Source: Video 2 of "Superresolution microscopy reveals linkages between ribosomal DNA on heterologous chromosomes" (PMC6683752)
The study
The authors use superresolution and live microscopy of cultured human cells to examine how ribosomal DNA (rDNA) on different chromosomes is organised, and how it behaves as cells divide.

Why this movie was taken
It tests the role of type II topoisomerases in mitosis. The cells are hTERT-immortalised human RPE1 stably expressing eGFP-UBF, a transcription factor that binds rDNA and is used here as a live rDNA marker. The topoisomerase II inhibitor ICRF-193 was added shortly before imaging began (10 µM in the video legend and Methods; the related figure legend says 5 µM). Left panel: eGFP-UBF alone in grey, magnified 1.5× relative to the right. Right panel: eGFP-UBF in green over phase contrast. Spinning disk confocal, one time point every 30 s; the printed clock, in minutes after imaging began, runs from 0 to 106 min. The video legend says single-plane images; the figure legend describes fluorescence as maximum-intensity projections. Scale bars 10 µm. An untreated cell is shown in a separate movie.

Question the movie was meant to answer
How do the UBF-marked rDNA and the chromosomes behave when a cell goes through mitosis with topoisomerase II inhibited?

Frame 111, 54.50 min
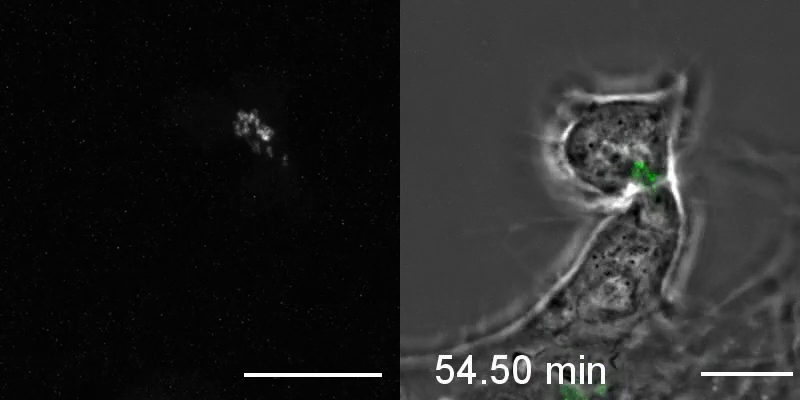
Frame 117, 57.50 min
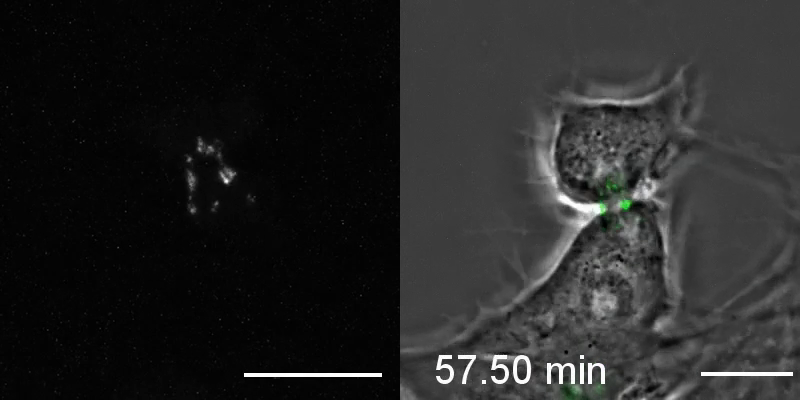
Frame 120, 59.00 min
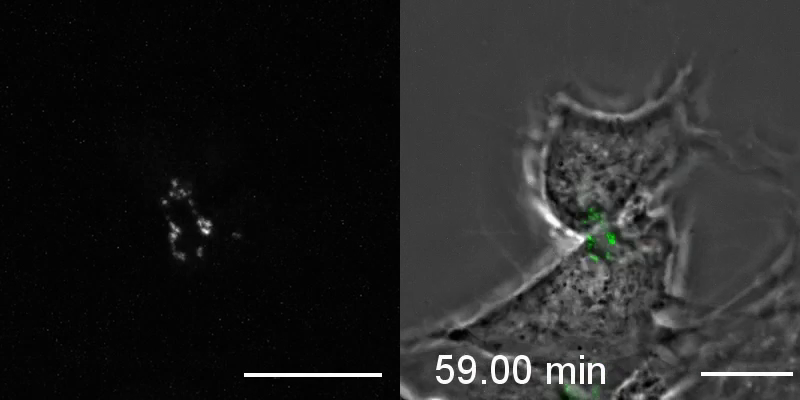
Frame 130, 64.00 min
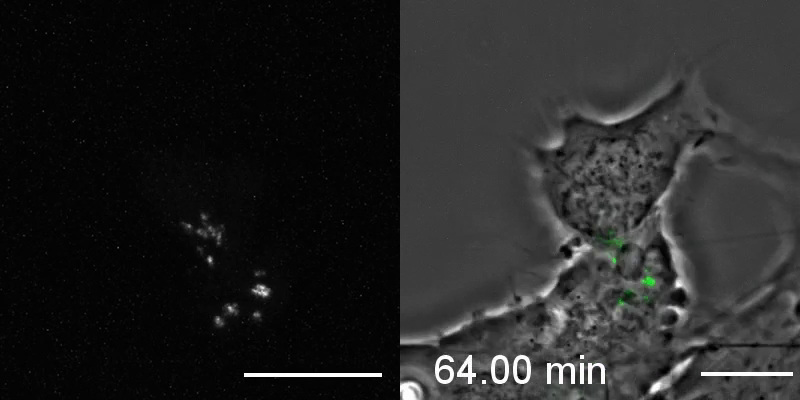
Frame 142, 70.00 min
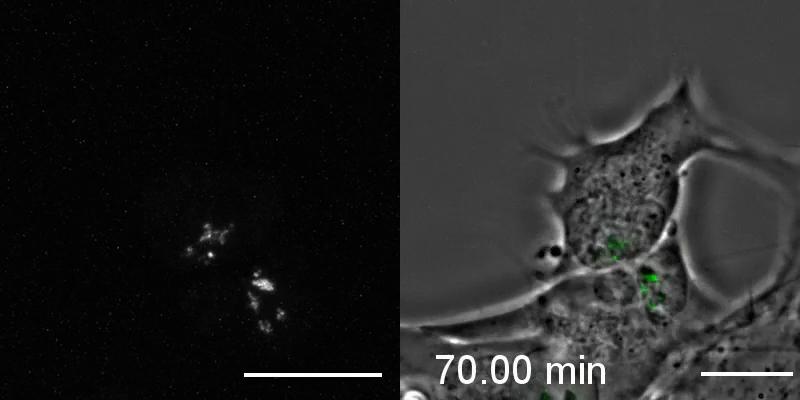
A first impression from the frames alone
A beaded UBF strand spans the neck as the rDNA is drawn into two groups. Seen: at 60 min fine beads run between the two UBF groups through the narrow contact. At 63-64 min an elongated focus remains between them. Inference: rDNA itself may form part of the chromatin bridge and be stretched into a strand, which would be a direct sign of linked rDNA. Sister rDNA links, links between different acrocentrics, or rDNA carried on other entangled chromosomes could all produce it. Chance alignment of decondensing arrays is also possible.

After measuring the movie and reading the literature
Ribosomal-DNA marker forms a thinning thread between daughters
In one human cell dividing with its DNA-untangling enzyme blocked, the marker of ribosomal DNA forms a beaded thread across the neck between the daughters that dims over about four minutes until it can no longer be seen.

What could not be tested comes first. The movies show UBF in projection, with no DNA label, depth or damage marker, and there is one cell per condition. That the thread is DNA under tension, held by catenation, is inference.

What is seen: with topoisomerase II blocked, this RPE1 cell furrows at about 41 min while its UBF stays as one set. At 51-54 min it is one cluster plus a faint separate focus beside the waist. From about 55.5 min it opens into two legs across the waist. One of the two legs measurably joins the upper and lower groups. The intensity at which its ends remain joined falls in all nine frames from 56.5 to 60.5 min, 46 to 12 units, and reaches background at 61 min. The focus at its lower end lengthens from 1.7 to 2.2 um and shortens again around the gap.

Several measurements count against a simple stretched thread. Unconnected side-to-side pairs reach 13.7 units, so 60-60.5 min is not distinguished from them; the earlier frames are. Between the nearest ends the right leg does not lengthen while it first dims, and the upper group dims too. The left leg fluctuates before its lower half parts at about 61-62 min, and its upper half is already at background by 58.5-59 min. Its elongated middle focus is two small foci from 63.5 min. The gap is not cleanly empty at frames 125-126.

The dexrazoxane cell (Video 3) shows bead trains between parting groups, but no continuous thread. The untreated cell (Video 1) shows neither, though its rDNA parts in anaphase, an earlier stage.

The best reading is unresolved rDNA chromatin drawn out between the daughters. The movie cannot say whether sisters, different acrocentrics or neighbouring entangled arms provide the link, nor whether the thread breaks or becomes too faint to see.

The paper shows the fixed equivalent: rDNA FISH in the furrow with both drugs (Fig. 9B, S5C). Its stills from this movie skip 55.5 to 78.5 min, and the passages read do not mention a thread parting. UBF-marked ribosomal bridges are an established class, with PICH and topoisomerase II acting at rDNA. What remains new is a live time course of one thread in one cell: a new case of a known kind. In this one cell it also qualifies the legend's "complete lack of rDNA segregation", because UBF ends in two groups. A DNA dye, PICH and a damage marker at this stage would separate a break from a UBF-dark thread.

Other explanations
1. Chance alignment of decondensing arrays in projection, about 0.15. For: depth is collapsed, arrays are becoming beaded, side-to-side pairs reach 13.7, and the left upper half is at background. Against: seven frames (115-121) above all controls measured, smooth dimming, none in the untreated cell. Measured lateral pairs cover frames 117-124 only.
2. General spreading or dimming of UBF with no tension, about 0.05 alone, and likely a contributor. For: the upper end dims over frames 114-120. Against: the right focus's long axis rises then falls.
3. Focus or display artefact, about 0.05. The phase panel jumps at 121-122 but the UBF panel does not, and dimming begins earlier.
4. Within the stretched-chromatin reading, rDNA is carried passively on other entangled chromosomes: not distinguishable; about 0.4 of that reading. 
5. Within it too, UBF loss leaving a dark DNA thread rather than a break: undecided. Total UBF (54,000-92,000, noisy) is too insensitive to a faint thread to test this.

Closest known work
Nearest, opened: PMC6683752 (the source) - same drugs and marker, rDNA trapped across the furrow in fixed cells. Left as new: only the live time course of one thread in one cell.
PMC6226235 (opened): review; "ribosomal ultrafine bridges" from catenated rDNA, marked by UBF. Same class of object; no such live sequence in the passages read.
PMC4686863 (opened): PICH and topoisomerase II on ultrafine bridges and with UBF at rDNA; ICRF-193; mainly chicken cells, some human.
PMC8565832 (opened): review; rDNA bridges; cites Daniloski et al. 2019 (human rDNA resolved in anaphase through tankyrase 1, condensin II, topoisomerase IIalpha), not read and possibly closer.
PMC6316547 (opened): review of rDNA bridges in chicken cells.
PMC5053587 (Nielsen and Hickson 2016): tried, not in the open collection.
PMC2938479 (abstract opening only): stretching and recoiling of yeast chromosomes in anaphase.

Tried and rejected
A first joining measurement with distant ends gave a false 0.5 at frame 123 because the thread left the corridor; redone from the nearest bead. The automatic two-group split in Video 3 depends on where the widest gap falls, so its link levels are only indicative. The phase jump at 121-122 was rejected as the cause. Total UBF was dropped as a test of marker loss: too noisy. An earlier statement that both legs thin steadily was withdrawn: only the right one does. Daniloski 2019 could not be reached: no searches left, and the PMC number tried was not in the open collection.

